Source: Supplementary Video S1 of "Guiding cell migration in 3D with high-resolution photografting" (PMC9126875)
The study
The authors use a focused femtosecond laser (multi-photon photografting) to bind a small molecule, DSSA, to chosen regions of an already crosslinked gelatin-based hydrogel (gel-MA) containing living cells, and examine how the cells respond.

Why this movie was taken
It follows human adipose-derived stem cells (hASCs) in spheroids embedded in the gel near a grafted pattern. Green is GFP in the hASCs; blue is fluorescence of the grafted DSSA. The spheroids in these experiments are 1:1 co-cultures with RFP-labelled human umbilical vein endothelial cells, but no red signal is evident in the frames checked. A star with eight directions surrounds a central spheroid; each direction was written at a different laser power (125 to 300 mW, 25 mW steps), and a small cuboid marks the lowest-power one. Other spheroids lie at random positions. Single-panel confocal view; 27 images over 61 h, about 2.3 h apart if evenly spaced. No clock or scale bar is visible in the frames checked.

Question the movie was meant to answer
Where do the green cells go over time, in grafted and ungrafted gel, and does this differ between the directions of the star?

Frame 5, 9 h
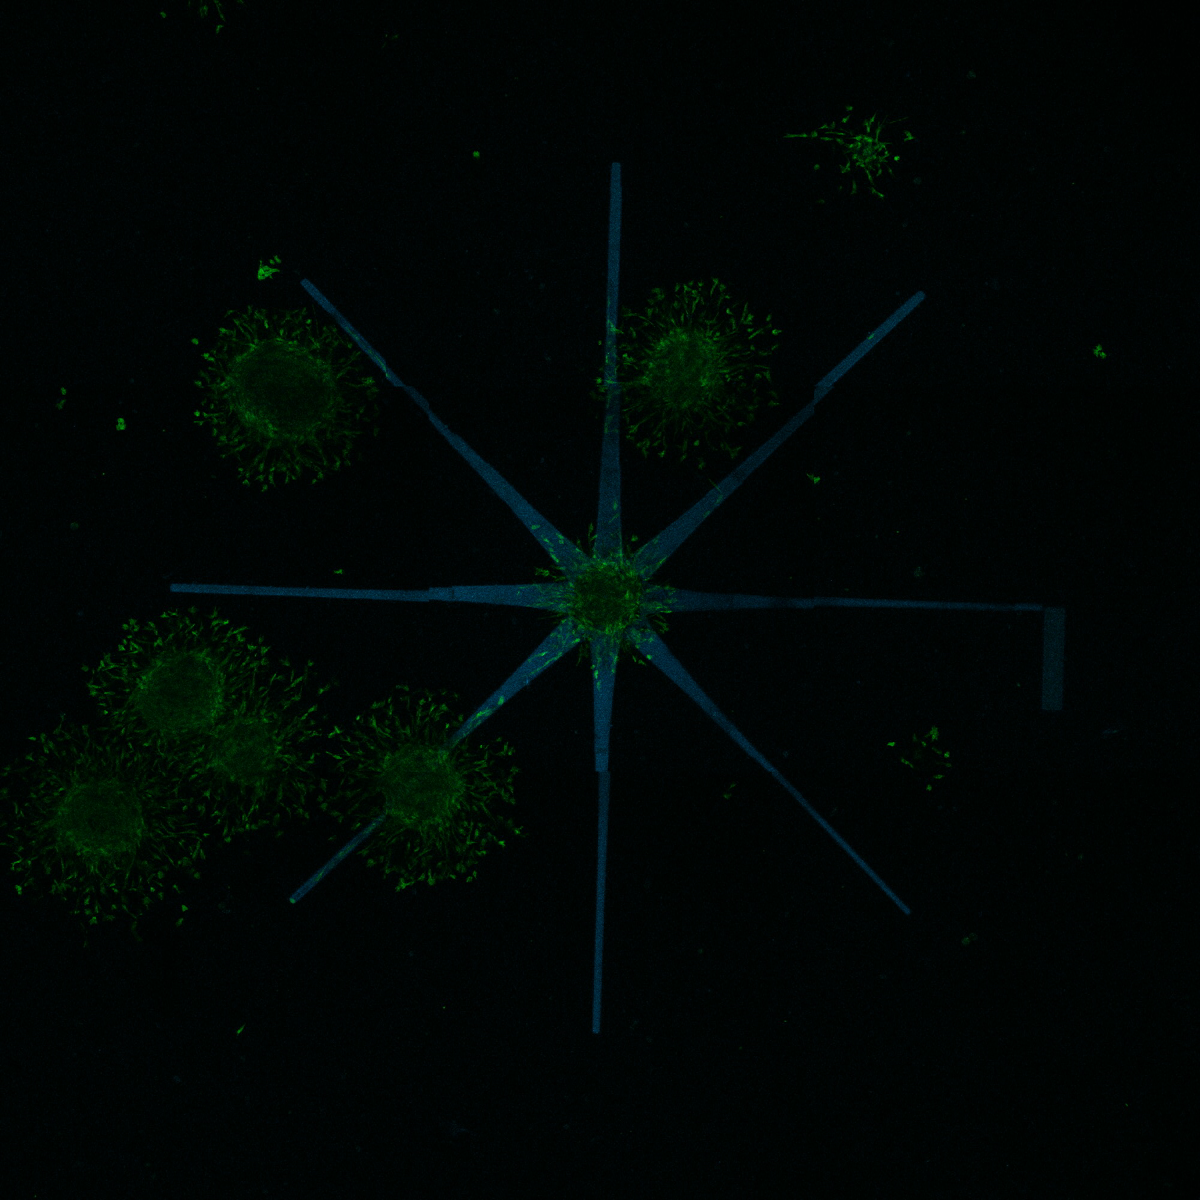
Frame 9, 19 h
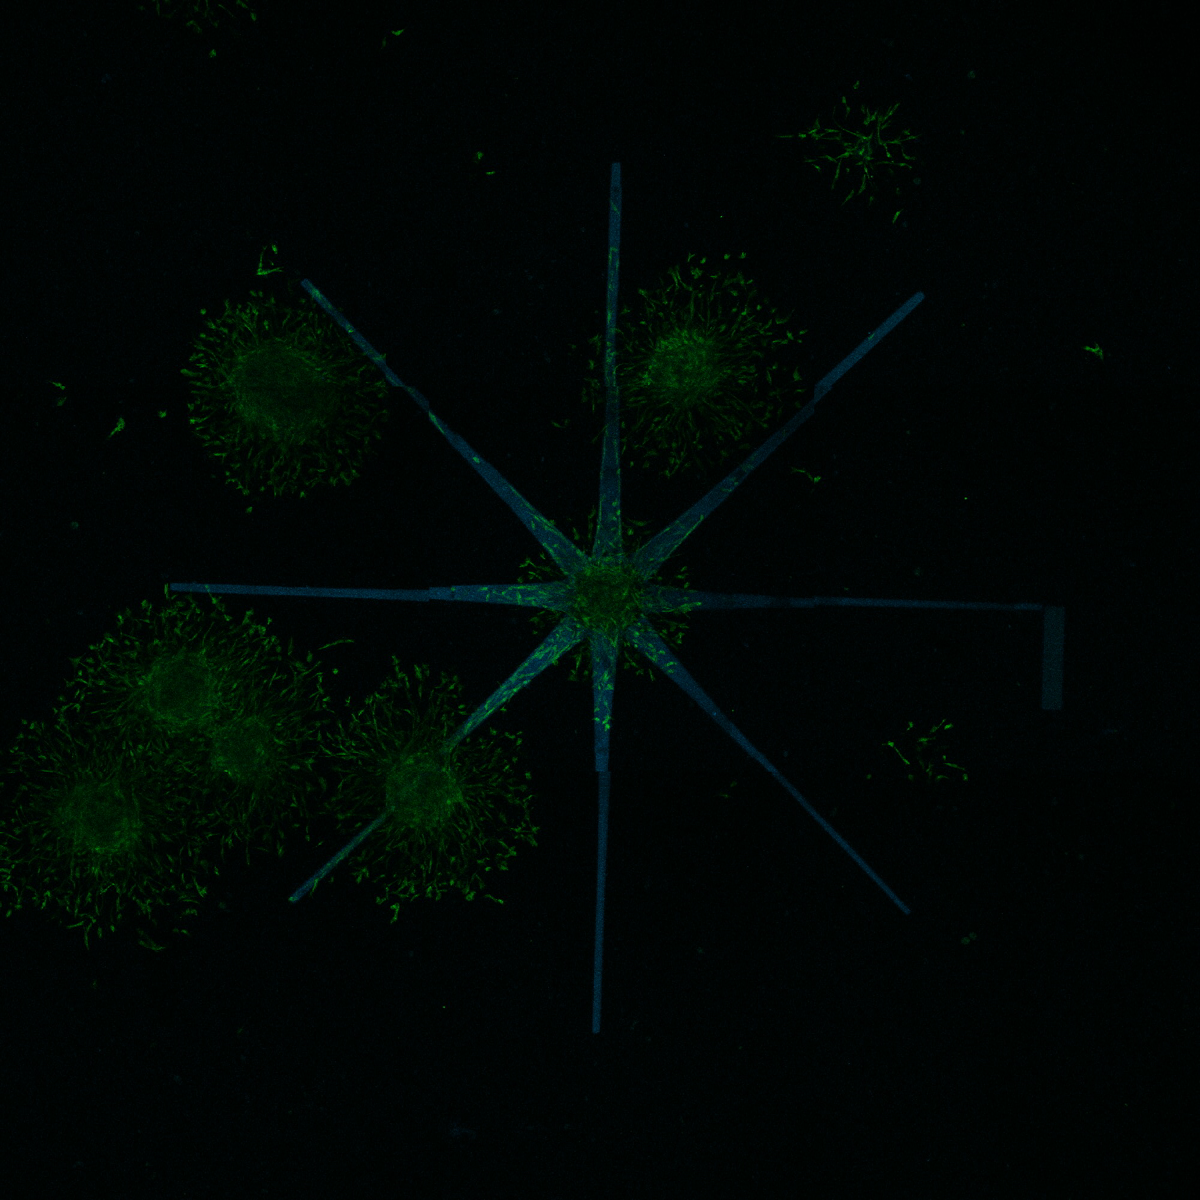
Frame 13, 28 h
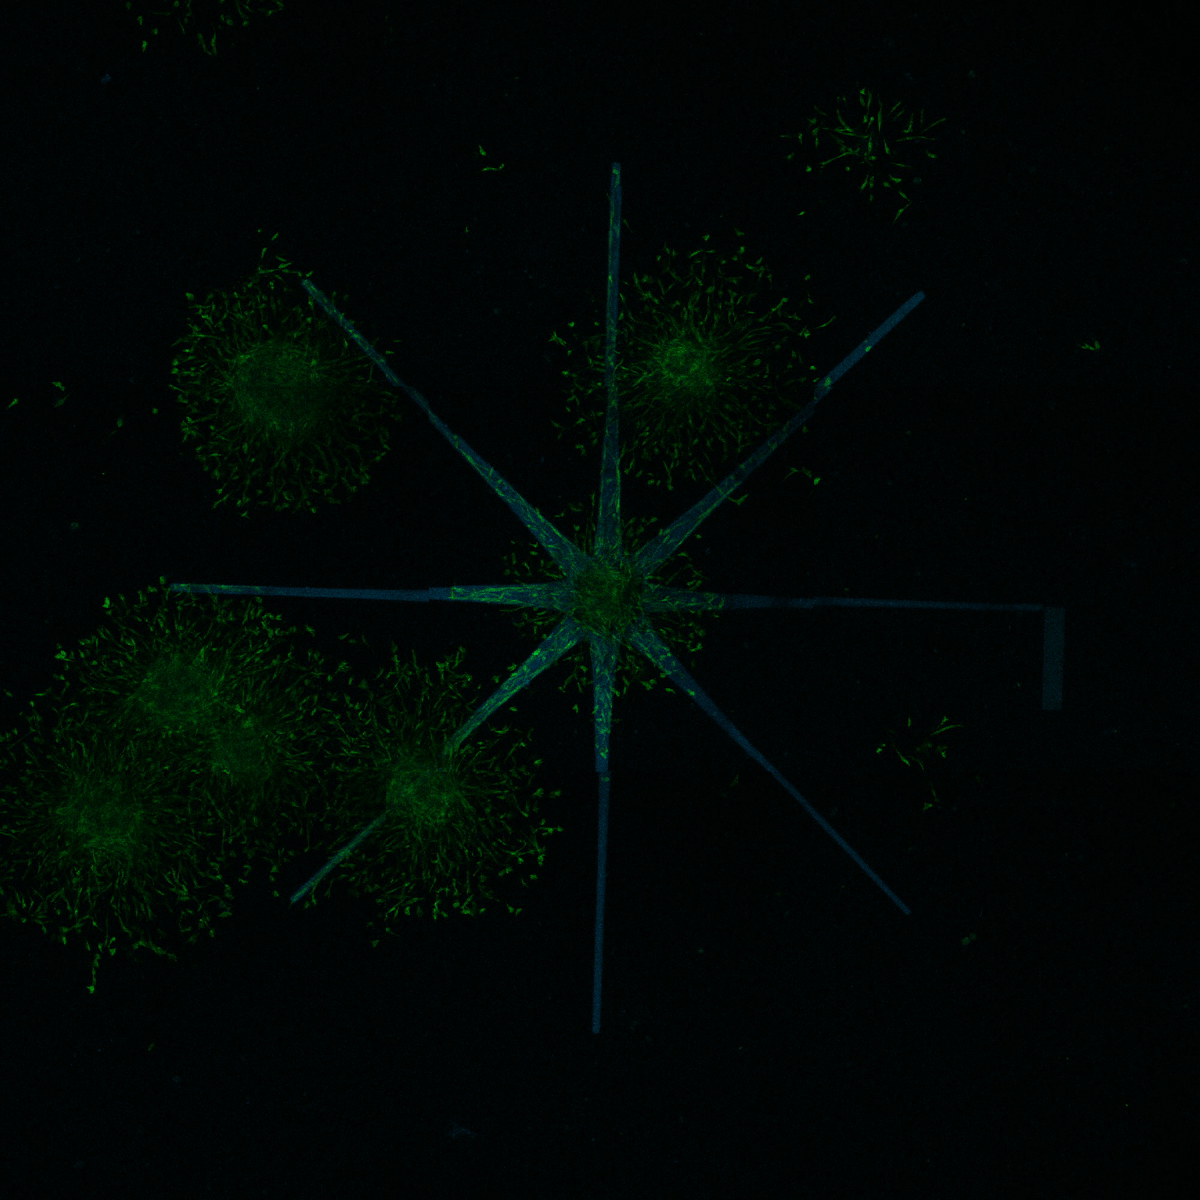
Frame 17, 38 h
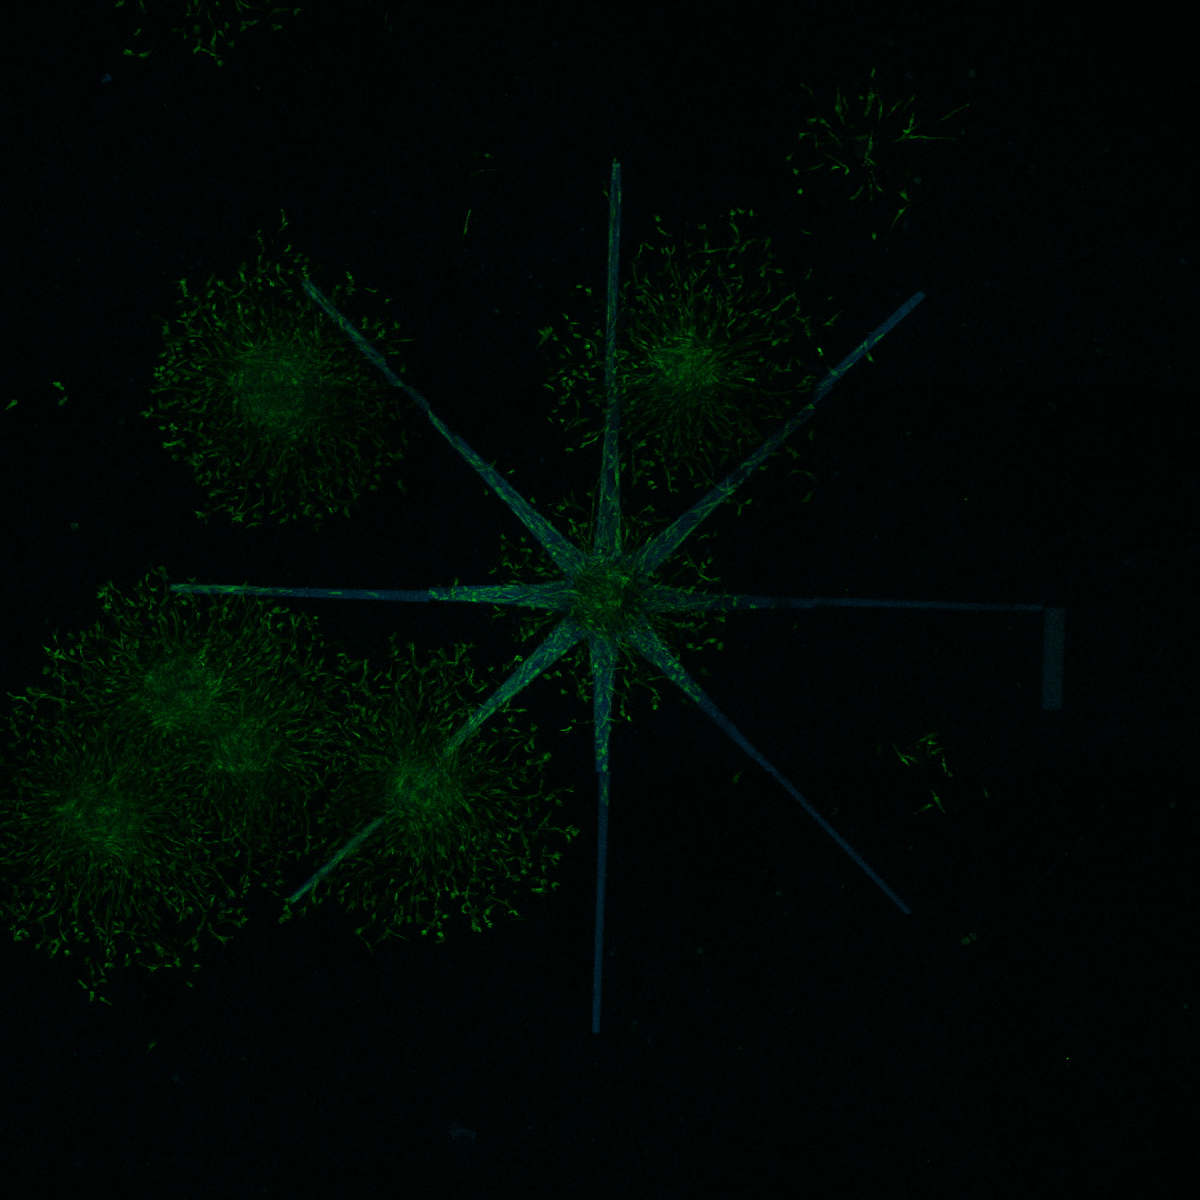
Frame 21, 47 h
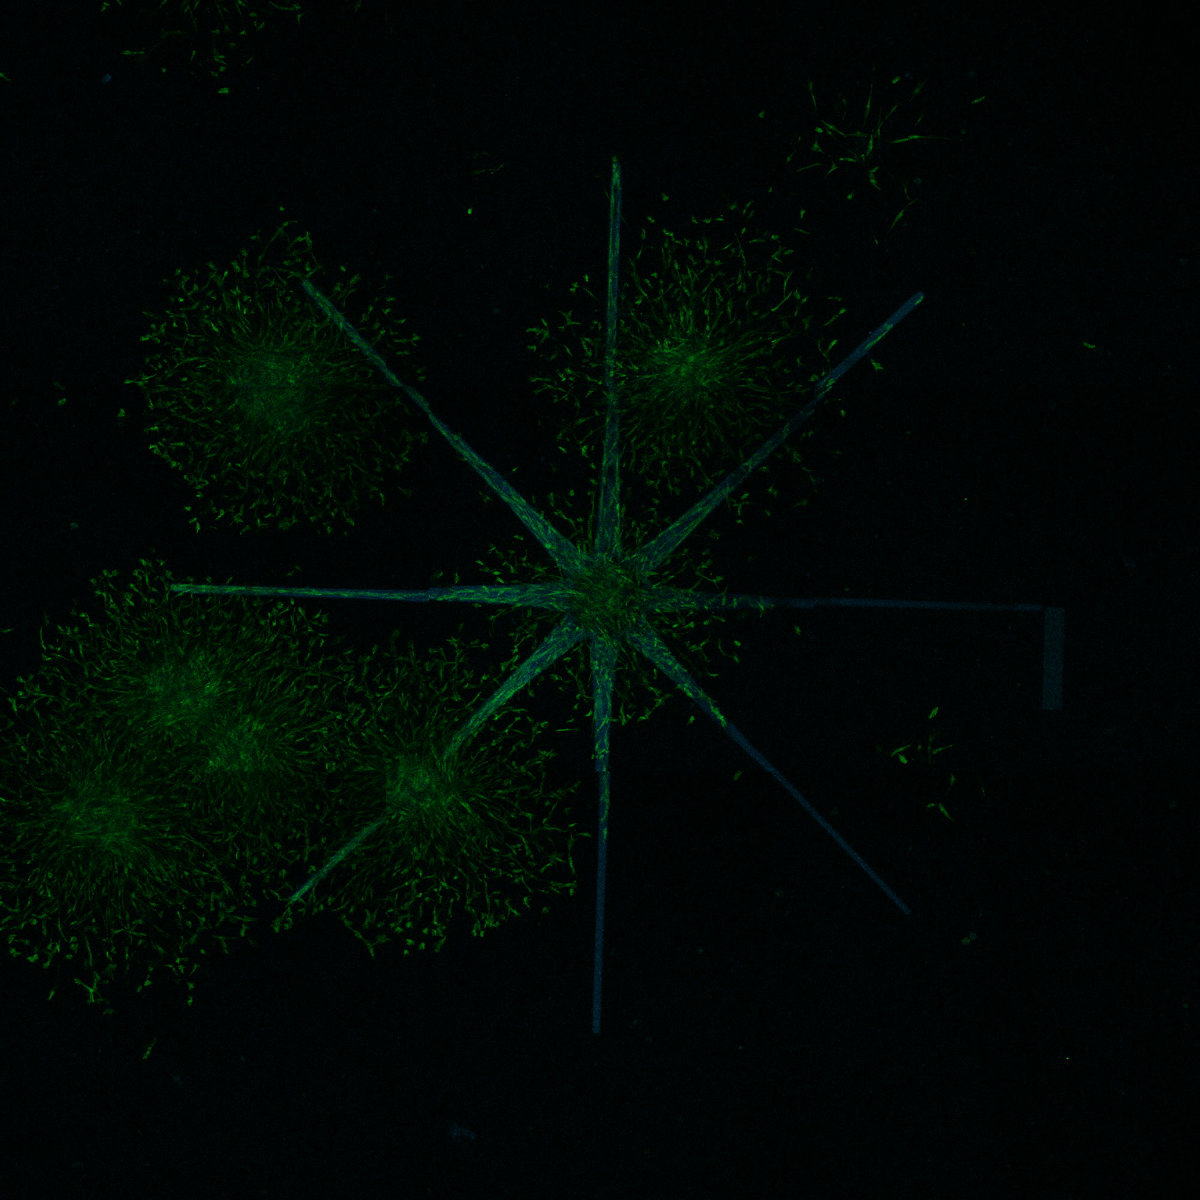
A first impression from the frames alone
Grafted gel acts as a sharply bounded fast track: stem cells align, stay inside and outrun cells in unmodified gel. Seen: from about 9 h, cells on the arms lie along the arm axis and advance well beyond cells in the gaps. Streams keep the arm's outline to 61 h, while free fringes stay radial and slow. Spheroids that touch other arms show the same behaviour, so it is not peculiar to the central spheroid. Inference: a local material change (looser or swollen mesh, easier proteolysis, better grip) fits better than a diffusing attractant. It is notable because a small molecule added to an already crosslinked gel might be expected to tighten it rather than open it.

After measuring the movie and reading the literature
Stem cells follow laser-grafted lanes in soft gel
Stem cells leaving a spheroid line up in, mostly stay in, and move ahead faster along gel lanes to which a small molecule was laser-bonded, which the authors already report along with the likely reason.

First, what cannot be tested: there is one movie, one central spheroid and one arm per power, no 3D cell tracks and no stiffness data. The cause is therefore untested here.

What is seen is clear. The graft dye leaks into green, so an empty lane looks green; after unmixing, empty graft falls to zero and cells remain. There is no drift.

Cells advance faster on arms. Over 9-28 h the five measurable arms move at 2.8-5.8 px/h and the six measurable gaps at 1.5-2.4. At 19 h all six readable arm fronts lead all eight gaps, two of them by only a few pixels. By 61 h two of the three arms free of neighbours are far ahead (366 and 237 px, next to a gap at 149). The weakest arm leads slightly, then stalls near 165 px while the gap beside it catches up, as the reader's exception says. Against the claim, one strong arm (275 mW) was no faster than the gaps over its first three points.

Cells align in seven of eight arms at 61 h. Radial outgrowth from a star centre would mimic this, so arms touched by side spheroids are the better test: in three of three, cells lie along the arm inside it and not 10-20 px aside. A few early strips beside arms were aligned too. Signal drops 2.3-7x at the edge in eight of eight arms, so cells mostly, not always, stay inside. Comparison with free spheroid fringes is by eye only.

The paper reports this: alignment, migration into lanes, recruitment from touching spheroids, a power effect, and a laser-only sample without DSSA that shows no lanes. Figs 3 and 5 repeat the lanes. The reader's mechanism, a looser or softer local gel, is the authors' own hypothesis, with AFM they call unreliable. It is plausible; grip and bound serum factors are not separated from it.

One detail is not in the text. In two of eight arms (275 and 300 mW) cells favour both edges over the centre at 19-38 h. Paired lines are visible in the Fig 4 inset at 300 mW and in Fig 3c. But the trend with power is not significant, one arm is reversed, Fig 3c shows the pair at 225 mW too, and stacked rods or joining cells could contribute. Nearest opened work is guidance along gelatin interfaces and ablated collagen tracks. It is a lead only; optical sections through a 300 mW arm at 15 h would test it.

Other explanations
1) Better grip, or serum factors held on the sulfonated graft: about 20%. Fits the sharp boundary; the authors name medium density. Not separable here. 2) Diffusing attractant: about 5%. Beside the arms cells are not turned along the axis and two arms carry streams both ways; but cells pointing across the axis near an arm could also be heading toward it, so alignment alone does not exclude it. 3) Laser damage without DSSA: about 3% (authors' control, one sample). DSSA-sensitised damage is not tested by that control. 4) Bleed-through or display artefact: under 2%; unmixed empty graft is zero. Edge effect only: side-spheroid cells joining N and NE, stacked rods seen in projection, or partial cavitation at high power; none excluded.

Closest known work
PMC9126875 (source, opened): same finding, control and hypothesis; what is left is arm-versus-gap numbers and the unmentioned edge lines. PMC10980809 (opened, passages): meniscal cells leaving spheroids, with MSCs as a second cell type, move fast along interfaces in bicontinuous gelatin gels; same interface guidance, no laser lanes or dose. PMC12998415 (opened, passages): multiphoton-ablated tracks in collagen speed tumour cell migration, with adhesions and actin aligned to track walls; empty tracks rather than grafted gel. PMC10189430 (abstract in search only): MSC spheroids leave fast-relaxing gels more readily; no pattern.

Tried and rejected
Connected-component fronts failed and were replaced. Slopes in a check used unequal windows for arms and gaps; a check replaces them. My earlier wording that the 125 mW arm has no speed advantage anywhere, and that the 150 mW arm leads only after 45 h, was wrong: both lead slightly earlier, and the 125 mW arm then stalls. Free-spheroid radii hit the region limit and are not used, so the comparison with free fringes is by eye only. Fronts where neighbours joined are not used late. Steps in the arms near x 430/820, y 385/770 were not interpreted.

